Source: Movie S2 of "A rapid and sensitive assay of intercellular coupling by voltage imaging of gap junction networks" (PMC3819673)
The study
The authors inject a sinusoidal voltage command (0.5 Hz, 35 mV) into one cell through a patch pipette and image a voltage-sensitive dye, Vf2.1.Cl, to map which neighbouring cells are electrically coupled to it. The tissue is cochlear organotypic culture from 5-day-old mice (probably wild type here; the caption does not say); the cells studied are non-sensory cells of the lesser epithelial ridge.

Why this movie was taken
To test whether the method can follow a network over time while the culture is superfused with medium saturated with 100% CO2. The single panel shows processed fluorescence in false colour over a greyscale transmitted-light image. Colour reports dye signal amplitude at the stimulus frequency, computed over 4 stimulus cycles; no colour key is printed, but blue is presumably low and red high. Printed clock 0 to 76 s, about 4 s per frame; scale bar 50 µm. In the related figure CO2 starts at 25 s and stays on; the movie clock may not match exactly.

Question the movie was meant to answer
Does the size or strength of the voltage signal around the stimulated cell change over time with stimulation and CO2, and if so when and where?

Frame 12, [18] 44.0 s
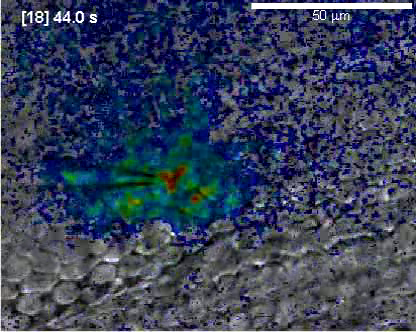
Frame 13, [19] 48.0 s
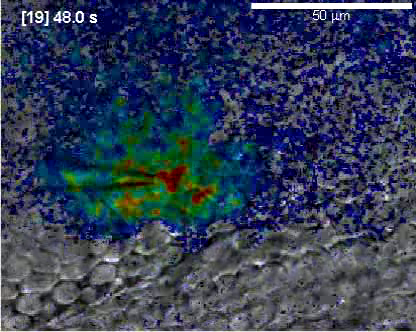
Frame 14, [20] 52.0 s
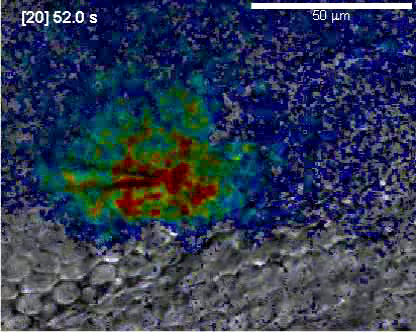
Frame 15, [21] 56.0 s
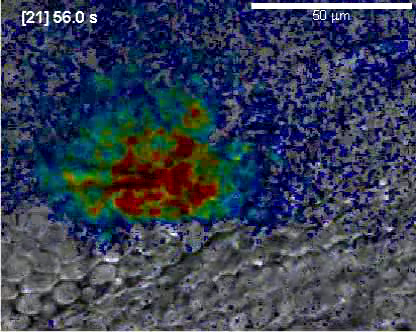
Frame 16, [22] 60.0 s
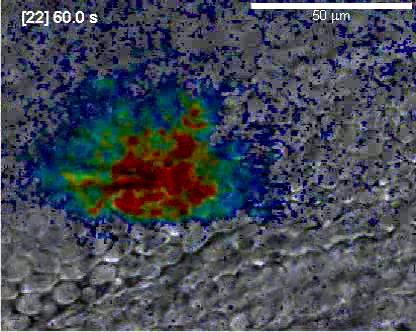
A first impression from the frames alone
The core strengthens well past its starting level before the network loses reach. Seen: from 44 to 56 s the patched cell and its near neighbours rise from moderate to near the top of the scale. At 52 s the weak remote response is still dense. Only from 56-60 s does it fail, and the continuous fringe then retreats to 76 s. Known: closing junctions raises the input resistance of the patched cell but lowers voltage transfer to remote cells, while closing leak channels raises both. Inference: the order (core up with reach kept, then core up with reach lost) suggests two steps. Non-junctional or hemichannel conductance may fall first, with junctional closure following. A single progressive junction closure combined with imperfect voltage control at the pipette could also give a strong core. Uncoupling assays expect mainly loss, so a strong paradoxical gain is notable. It also means neighbour amplitude alone cannot report coupling.

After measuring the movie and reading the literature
Uncoupling gas boosts the core before reach shrinks
In one recording, CO2 that disconnects cochlear cells first made the electrically driven cell and its near neighbours respond about two to three times more strongly while faint distant responses persisted, and then distant cells dropped out; the paper already plots this and simulates it as closing junctions, although that simulation underestimates the neighbours' gain.

Tests that could not be run come first. There is one CO2 recording and no pipette current, conductance, washout or matched CO2-free record that I could find, so the pattern is seen but its cause is inferred.

What is seen: in all 9 of 9 cell-sized patches within 15 µm, the response exceeds 1.5 times its pre-CO2 level by 48 s, and by 52 s exceeds its starting level. Farther out, 65 of 69 patches at 40-80 µm are still mostly coloured at 52 s, but 10 at 60 s and none at 76 s. Their strength does not grow: 35 of 69 exceed 40 s and 23 of 69 exceed the start. So reach is held, then lost. An unresponsive strip does not brighten at 52 s, though it does at 36 s. Maps integrate 8 s, and hue clips the strongest core values.

This is already in the source paper. It describes a transient increase near the stimulated cell, cites this movie, plots it in Fig 5B and simulates it in Fig 5C. Another culture without CO2 shows no such surge (Fig 2C-D). The explanation is electrical: access resistance exceeds the input resistance of a well-coupled network, so closing junctions passes more of the command to the patched cell. Near cells gain until attenuation wins. The surge is expected, not paradoxical.

The two-step idea has only a limited basis. With the authors' parameters, uniform closure can raise a first neighbour at most 2.05-fold. All 8 of 8 neighbour patches reach about 2.5-3.1-fold at 52 s, and Fig 5B, read by eye, shows three ROIs rising almost equally to 48 s. Freeing the parameters reduces the misfit without removing it (rms 0.32 to 0.18). Joint loss of membrane and junctional conductance fits the near ROIs but overpredicts the far one. Closure sparing inner junctions also fits the near ROIs but underpredicts it. A dye-responsivity gain could contribute. Access resistance alone would need values at or below the 3-4 MΩ bare pipette.

None of this shows leak closing before junctions. A hemichannel source is weaker still, since raised CO2 is reported to open connexin26 hemichannels. The nearest paper I opened is the source itself; what is left is a quantitative shortfall of its simulation in one recording, checkable from the raw amplitudes and pipette current. Observation confirmed; interest low.

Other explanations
1. Membrane leak falls along with junctional conductance.
For: 71 nS junctional with 2.5 nS membrane fits 48 s (2.19, 2.23, 2.26; rms 0.02), good also at 40 and 52 s.
Against: extra free parameter, no conductance record, predicts ROI4 up 2.35-fold at 48 s (observed about 1.4) and 1.91 at 52 s (observed about 1.1); most far patches do not rise above 40 s. Membrane change alone gives only 1.6-fold in the core. Fits lower both conductances together and do not show leak first. A hemichannel source runs against reports that CO2 opens Cx26 hemichannels, though 100% CO2 is strongly acid. About 20%.
2. Graded closure sparing inner junctions (pipette HEPES/EGTA or uneven CO2 arrival).
For: fits ROIs 1-3 without membrane change (rms 0.03-0.06 at 48 s); sharp-edged core at 76 s.
Against: those fits predict ROI4 about 0.65-fold at 48 s, observed about 1.4 (noisy), and far patches hold until 52 s. About 30%.
3. Lower access resistance alone.
Against: needs about 2.5-3 MΩ at 48 s and 2 at 52 s, at or below the 3-4 MΩ bare pipette, and cannot remove distant signal. About 3%.
4. Dye responsivity gain (acid). Could supply part of a common early gain; cannot explain later distance-dependent loss; untested. About 15%.
5. Display artefact. Common scale in Fig 5B. About 3%.
Contributors are not mutually exclusive.

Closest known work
PMC3819673 (opened; nearest, and the source): same recording, surge and retreat plotted and modelled. Left as new: only the quantitative shortfall of its uniform junction-only model.
PMC11870076 (opened, passages): CO2 closes Cx26 gap junctions and opens Cx26 hemichannels; no network voltage map; opposite sign to the hemichannel idea.
PMC7987795 (opened, passages): methods review; passages seen do not describe this surge.
PMC3995526 (not opened, abstract opening only): poor single-pipette voltage control in low-resistance astrocytes.
PMC13477479 (not opened, abstract opening only): sub-millivolt imaging of coupled networks; no CO2 surge in what I saw.

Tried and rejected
- Per-frame rescaling: rejected by common scale and match to Fig 5B.
- Whole-field noise at 52 s: rejected by the bottom strip; not rejected at 36 s.
- Remote strengthening at 52 s as a claim: dropped, since 35 of 69 far patches exceed 40 s and 23 of 69 exceed the start.
- Access resistance drop alone: needs values at or below the bare pipette.
- Membrane drop alone: too small in the core.
- Uniform junction-only model rescued by other parameters: better (rms 0.18-0.20 instead of 0.32) but not good.
- Movie ROI2/ROI1 ratio after 52 s: discarded because both clip.
- Late frames: uniform two-parameter fit at 72 s is poor (rms 0.25), so no conductance is drawn from them.
- Searches for a published CO2 surge: nothing closer than the source.

